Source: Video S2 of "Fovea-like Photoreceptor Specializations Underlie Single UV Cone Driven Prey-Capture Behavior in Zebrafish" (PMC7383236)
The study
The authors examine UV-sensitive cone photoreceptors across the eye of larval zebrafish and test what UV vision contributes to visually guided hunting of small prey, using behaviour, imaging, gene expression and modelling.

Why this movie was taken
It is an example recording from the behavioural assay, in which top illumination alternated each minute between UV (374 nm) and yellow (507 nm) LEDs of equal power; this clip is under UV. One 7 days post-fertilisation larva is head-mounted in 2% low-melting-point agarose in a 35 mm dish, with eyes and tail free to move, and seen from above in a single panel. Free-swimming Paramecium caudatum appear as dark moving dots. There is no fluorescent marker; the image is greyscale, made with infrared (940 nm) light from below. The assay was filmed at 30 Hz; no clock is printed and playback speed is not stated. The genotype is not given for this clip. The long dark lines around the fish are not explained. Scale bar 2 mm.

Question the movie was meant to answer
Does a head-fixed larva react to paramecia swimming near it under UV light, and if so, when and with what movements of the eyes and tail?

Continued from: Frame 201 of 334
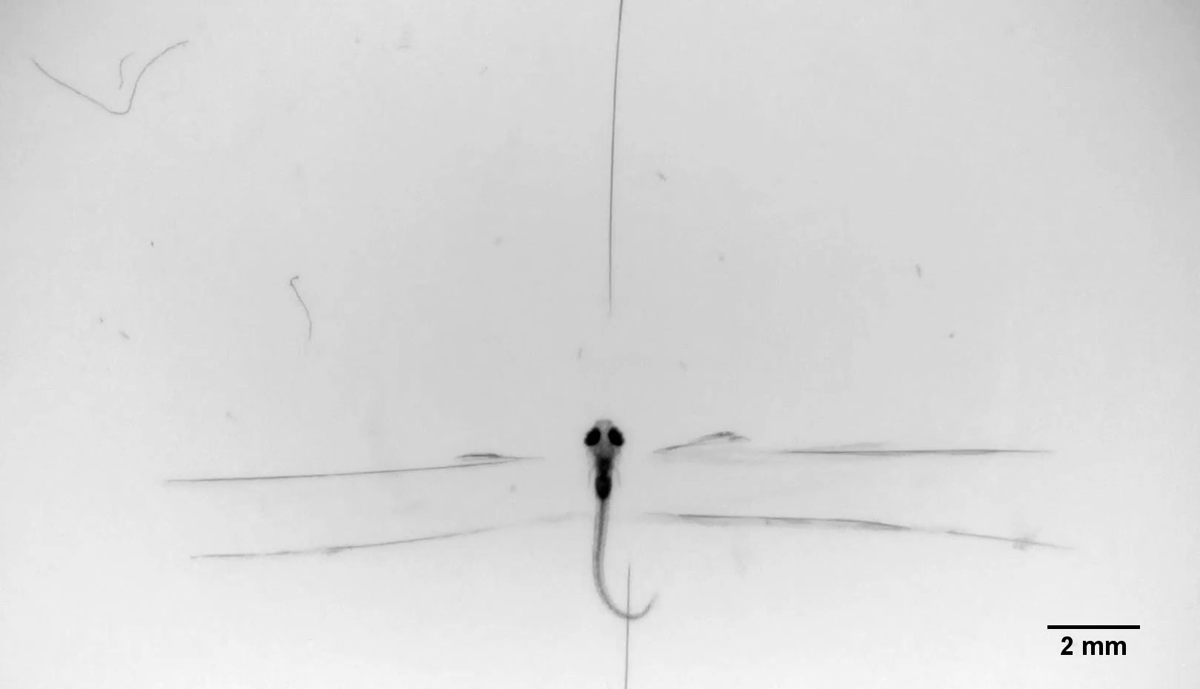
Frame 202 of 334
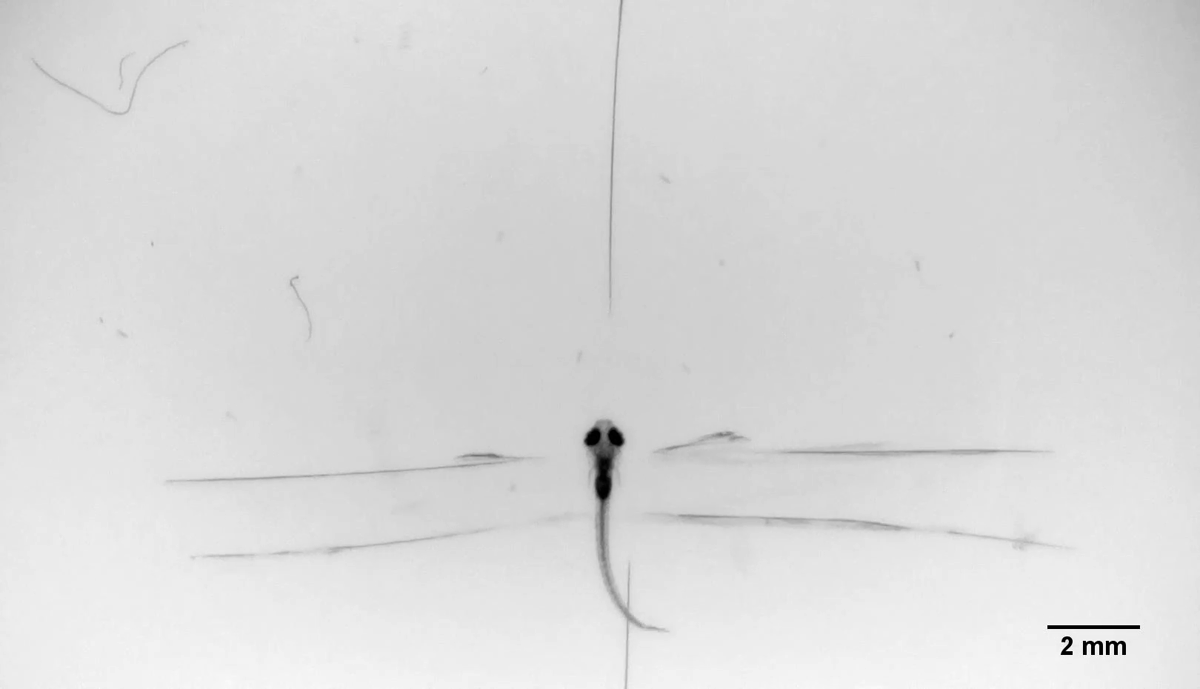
The larva is already releasing its deep rightward J-bend, still within the same hunt. In one 33 ms step the tail tip sweeps back about 0.8 mm, from pointing partly forward to pointing out to the right. The deepest curl therefore lasted less than about 67 ms. This release is faster from the start than that of the earlier rightward hook, which barely loosened in its first 33 ms.

The tail is not simply straightening, because its middle shifts slightly right as the tip opens, leaving a broader rightward curve. Right-side muscle near the tip is probably relaxing, helped by stored elastic recoil or left-side contraction. The mid-tail shift could reflect right-side contraction closer to the head, or just the easing of water forces that had pushed it left.

The eyes stay converged and both nearby paramecia have barely moved, so prey movement in this step probably did not end the bend. Its brief duration more likely comes from the spinal motor burst itself.

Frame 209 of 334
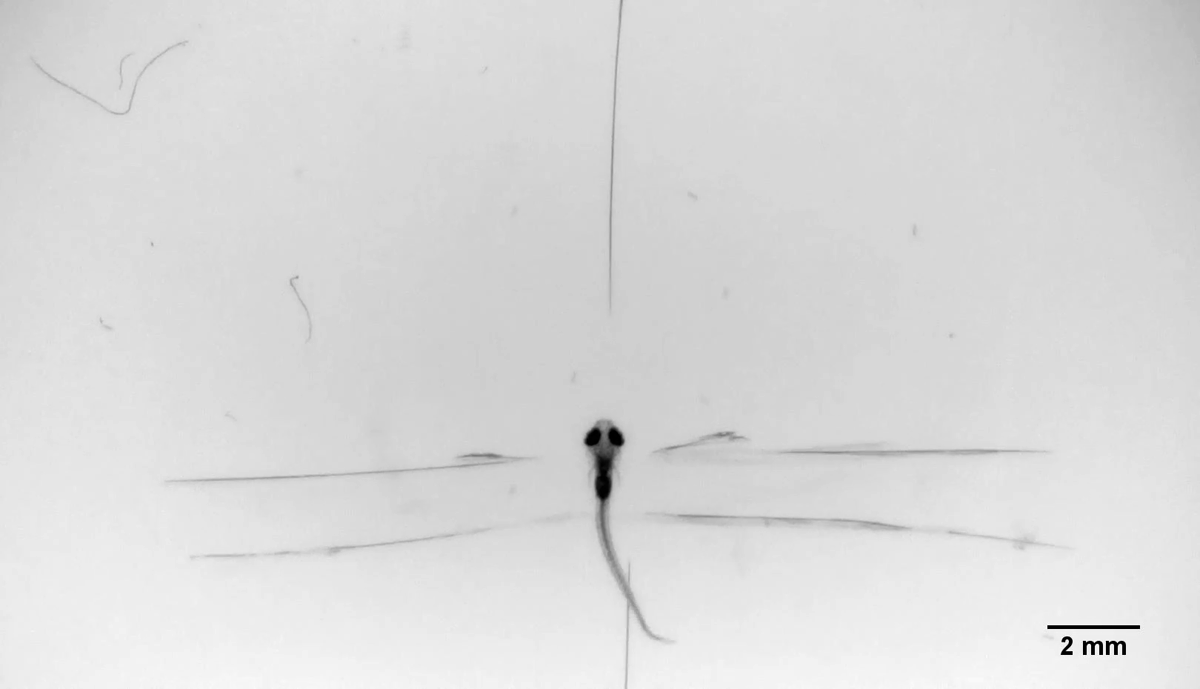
The larva is not ending the turn: it repeats its J-bend to the right, so the release in the last note was a lull between bends of one bout. Over about 67 ms the tail opens to a nearly straight rightward slant. The tip then hooks, curls until it points partly forward, is largely open again 33 ms later and by now is hooking afresh.

The tail never swings left of the midline in these frames. Spinal rhythm circuits are therefore probably running with a strong right-side bias, as in other larvae's J-turns, where one-sided bends repeat. Deep curls appear about 0.2 s apart, but 30 Hz sampling may hide faster beats.

The eyes stay converged. The faint rightward swimmer stays just over 2 mm away while its bearing shifts to roughly 75°, and the left paramecium nears to about 1.2 mm without drawing a visible leftward bend. This again favours the right-hand target, whose growing angular error may sustain the drive, though the fixed head also prevents any correction.

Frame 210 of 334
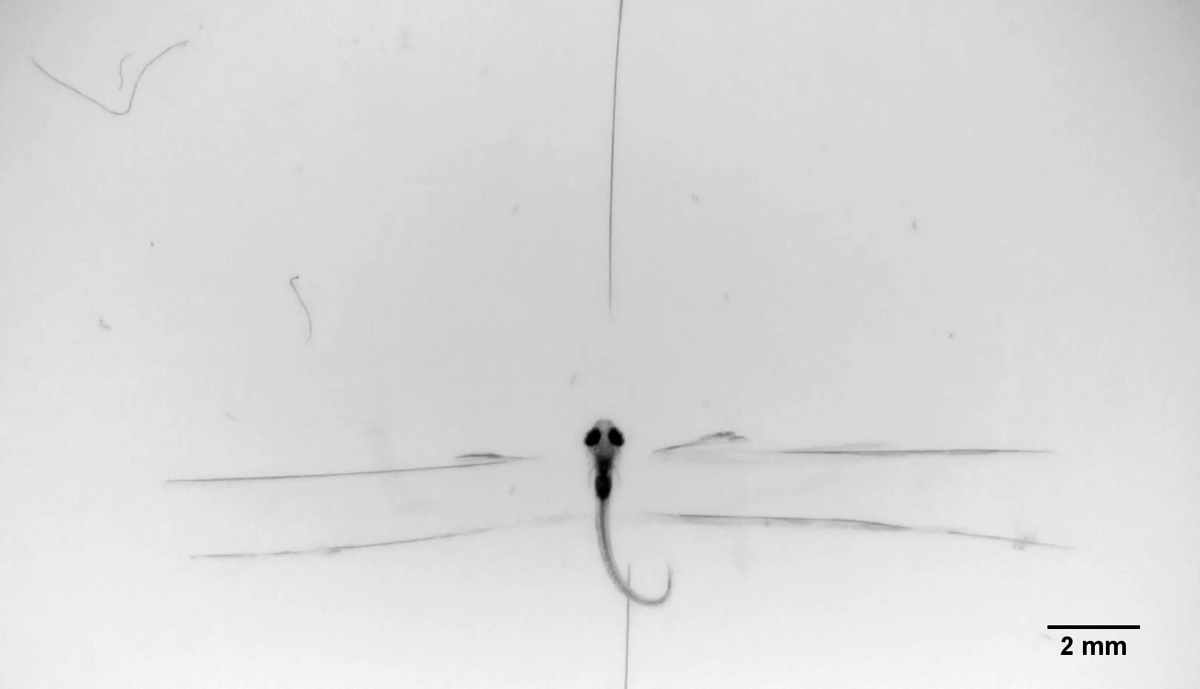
The larva drives its strongest rightward bend so far, so the hooking seen at the last frame was the start of another beat and the steering command has not faded. In one 33 ms step the tail tip sweeps about 1.6 mm, averaging nearly 50 mm/s, until it points almost straight toward the head. This is too fast for passive drift, so right-side fast muscle is probably contracting in a strong burst.

The curve now reaches into the middle of the tail, suggesting that spinal motor neurons recruit segments nearer the head as the turn strengthens. The trunk behind the head stays nearly straight and the eyes stay converged, which still fits a J-turn better than an escape. This curl follows the last by only about 0.1 s, so my 0.2 s spacing does not describe a steady rhythm.

Both nearby paramecia barely move, the faint one still far to the right, so this beat probably reflects an ongoing motor programme rather than a new prey cue.

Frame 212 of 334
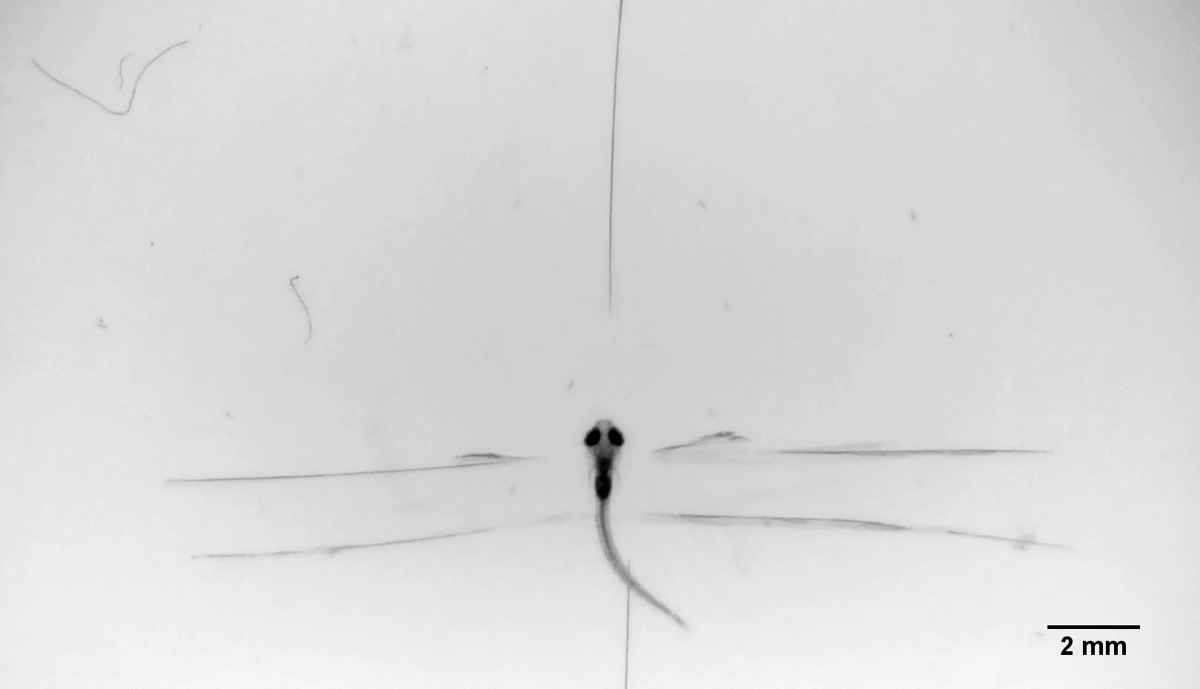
The larva uncurls its strongest rightward beat, but a rightward bend remains closer to the head, so the steering posture relaxes only in part. The tip opens first. Over one 33 ms step it swings outward by about 0.6 mm while the bend in the middle of the tail persists and shifts slightly right. The tip then sweeps back by about 1.2 mm, leaving the far tail nearly straight but slanting strongly right.

Right-side motor drive near the tip has probably ended, with elastic recoil or left-side contraction opening the hook. Meanwhile, continued right-side drive or passive water forces may hold the mid-tail bend. The tail does not cross the midline, which still fits a one-sided J-turn, although undersampling remains a limit.

The eyes stay converged. The faint swimmer is now almost level with the snout, far to the right, and the left paramecium nears to about 1 mm. Earlier openings led to new hooks, so this one alone does not show that the bout is over.

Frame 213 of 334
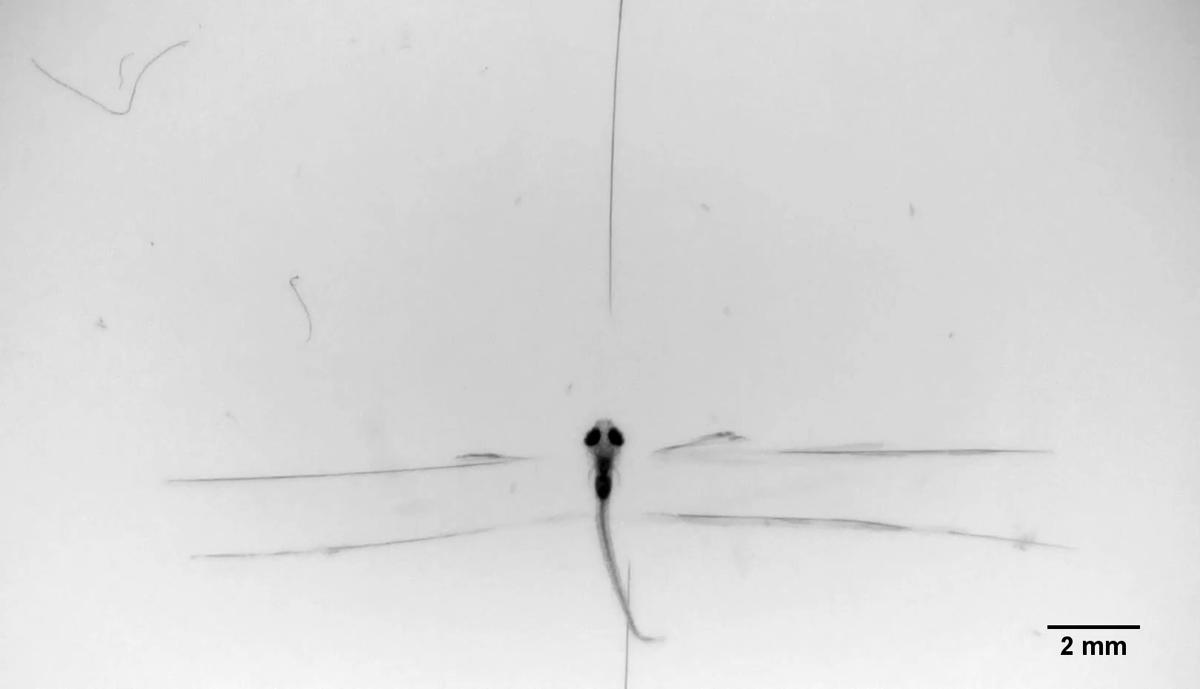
The larva goes on steering right, now passing the bend from the middle of its tail to the tip. In one 33 ms step, the mid-tail bend left in the last note largely eases, and the far tail swings up to about 0.8 mm back toward the midline. Meanwhile the tip, almost straight before, hooks right until it lies nearly perpendicular to the trunk.

This could be a bending wave travelling tailward, as in swimming larvae, with right-side muscle probably switching off in the mid-tail as segments nearer the tip become active. Prey-capture tail beats in other larvae run at about 30 Hz [PMC3650304], however, so these two frames may also catch different beats. Left-side contraction could help pull the mid-tail back, and water drag on the lagging tip could make some of the hook passively. The mid-tail bend was therefore probably a phase of the beat, not the held posture I suggested.

The tail still stays right of the midline and the eyes stay converged, so the rightward bias persists. Both nearby paramecia barely move, which again points to an ongoing motor rhythm, not a new prey cue.

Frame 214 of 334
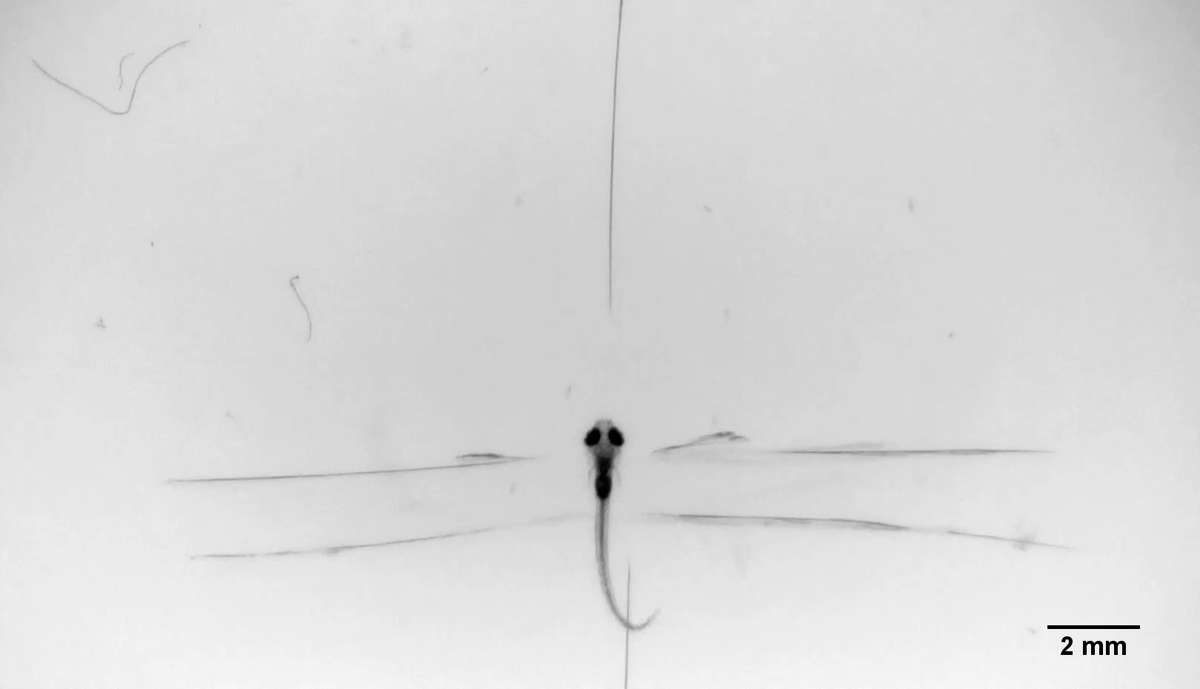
The larva turns the hook at its tail tip into another deep rightward J, so the bout continues with a fresh beat about 0.13 s after the strongest curl. In one 33 ms step the tail nearer the trunk straightens and shifts roughly 0.2 mm back toward the midline, while the tip advances by about 0.6 mm, from pointing sideways to pointing obliquely forward.

Water drag resists that forward sweep, so right-side muscle in the far tail is probably contracting; this weakens my suggestion that a passively lagging tip made much of the hook. The bend also broadens from the tip into the far third or more of the tail. My picture of a bend simply running off tailward was therefore too simple: neighbouring far segments now probably contract together, holding the curve as the region nearer the head relaxes.

The eyes stay converged, and the nearby paramecia barely move, so the beat again needs no new prey cue.

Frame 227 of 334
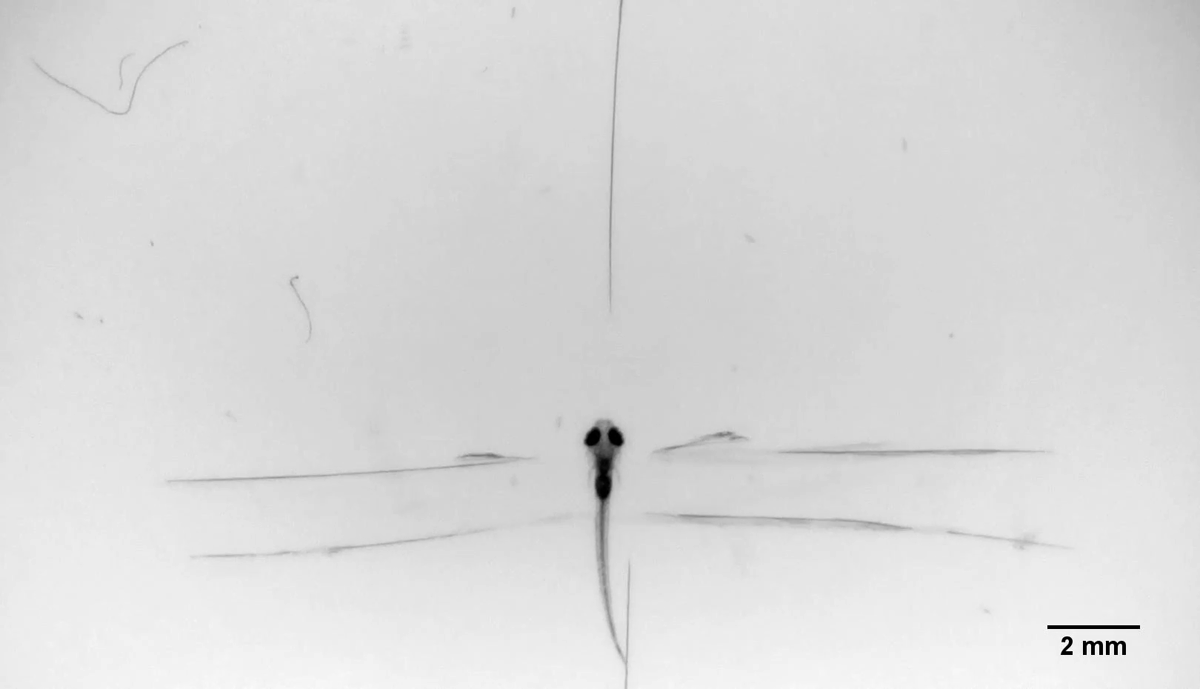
The larva has ended its rightward steering bout but keeps a hunting gaze, so tail drive and eye drive separate again, as they did after the first leftward bout. The deep J opens within about 67 ms, leaving only a short rightward hook at the tip. That hook then fades over the next 0.37 s or so, while the tail eases toward the midline but still leans slightly right. The rapid opening followed by a slow decay suggests the burst in the right-side tail muscles has stopped, leaving weak residual tone or passive elastic recoil damped by water. No new hook is visible, though a very brief one could be missed.

The eyes begin to relax with it: each drifts outward by about 3°, taking the angle between them from about 55° to 49°, still far above rest. The paramecium on the left swims past, from obliquely ahead to level with the snout, about 1 mm away, without drawing a visible leftward bend. The faint swimmer on the right has passed the eyes and is now behind and to the right, more than 3 mm from the snout. The fish may therefore have lost its target from the field ahead, but the motor burst could also have ended by itself. Persistent convergence argues that the hunting state continues.

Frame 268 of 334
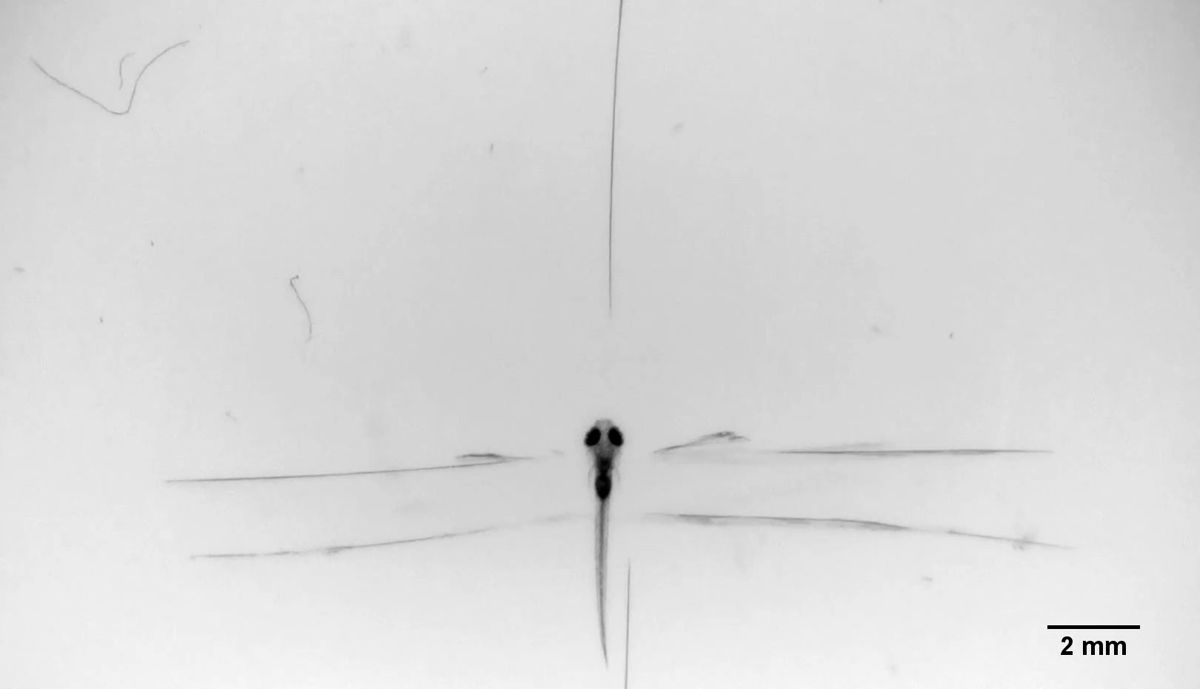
The larva goes quiet in the tail and slowly loosens its hunting gaze, as if the hunt were paused or beginning to fade. No new hook is visible over nearly 1.4 s. The rightward lean fades mostly within the first half second, then the tail tip settles close to the midline. So slow a return fits dying muscle tone and elastic recoil damped by water better than an active leftward swing.

Convergence has now lasted almost 5 s, but the angle between the eyes drifts from about 49° to 44°, mostly through the right eye turning outward. In other larvae, the eyes drift back toward the centre after saccades [PMC5050213], so a fading hold command is more likely than an active divergence. Larvae usually diverge their eyes when a hunt ends; here the fixed head prevents approach or strike, which may delay that.

Prey cues for another bout look weak. The left-hand paramecium has slowed to about 0.5 mm/s, drifting back beside the head to just behind the left eye, still less than 1 mm away. One swimmer passes about 3 mm to the right and goes on behind the fish, and another ahead and to the right recedes from about 5 to 6 mm. Lack of a suitable target may explain the quiet, though waning motor drive could too.

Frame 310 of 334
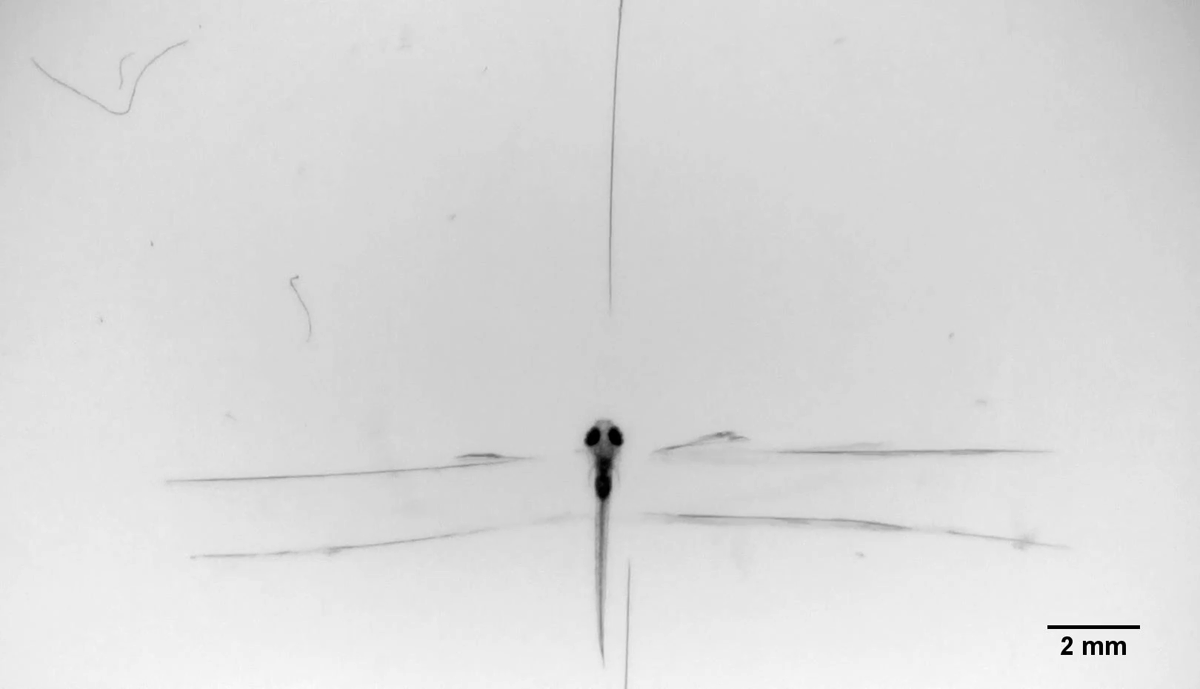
The larva keeps a converged but slackening gaze through another 1.4 s without a visible hook, so the paused state from the last note persists. The tail only settles slightly closer to the midline, consistent with the last residual tone dying away. Convergence has now lasted about 6 s, and about 3 s have passed since the last clear hook. The angle between the eyes eases from about 44° to 38°, both eyes drifting outward by about 3°. The eye command therefore outlives the tail bouts by seconds but decays slowly, which leans toward a fading hunt, although no abrupt divergence has occurred.

The swimmer ahead and to the right moves off at about 2 mm/s, from roughly 6 to 8 mm away, until nearly level with the snout. Another nears behind and to the right but remains nearly 6 mm from the right eye. The left-hand paramecium, by contrast, creeps inward to lie only about 0.2 mm from the edge of the left eye, behind it, and still draws no bend. Lack of nearby prey alone therefore does not explain the quiet tail. A target so far back may be a poor cue, or may lie at another depth, and waning motor drive remains possible.

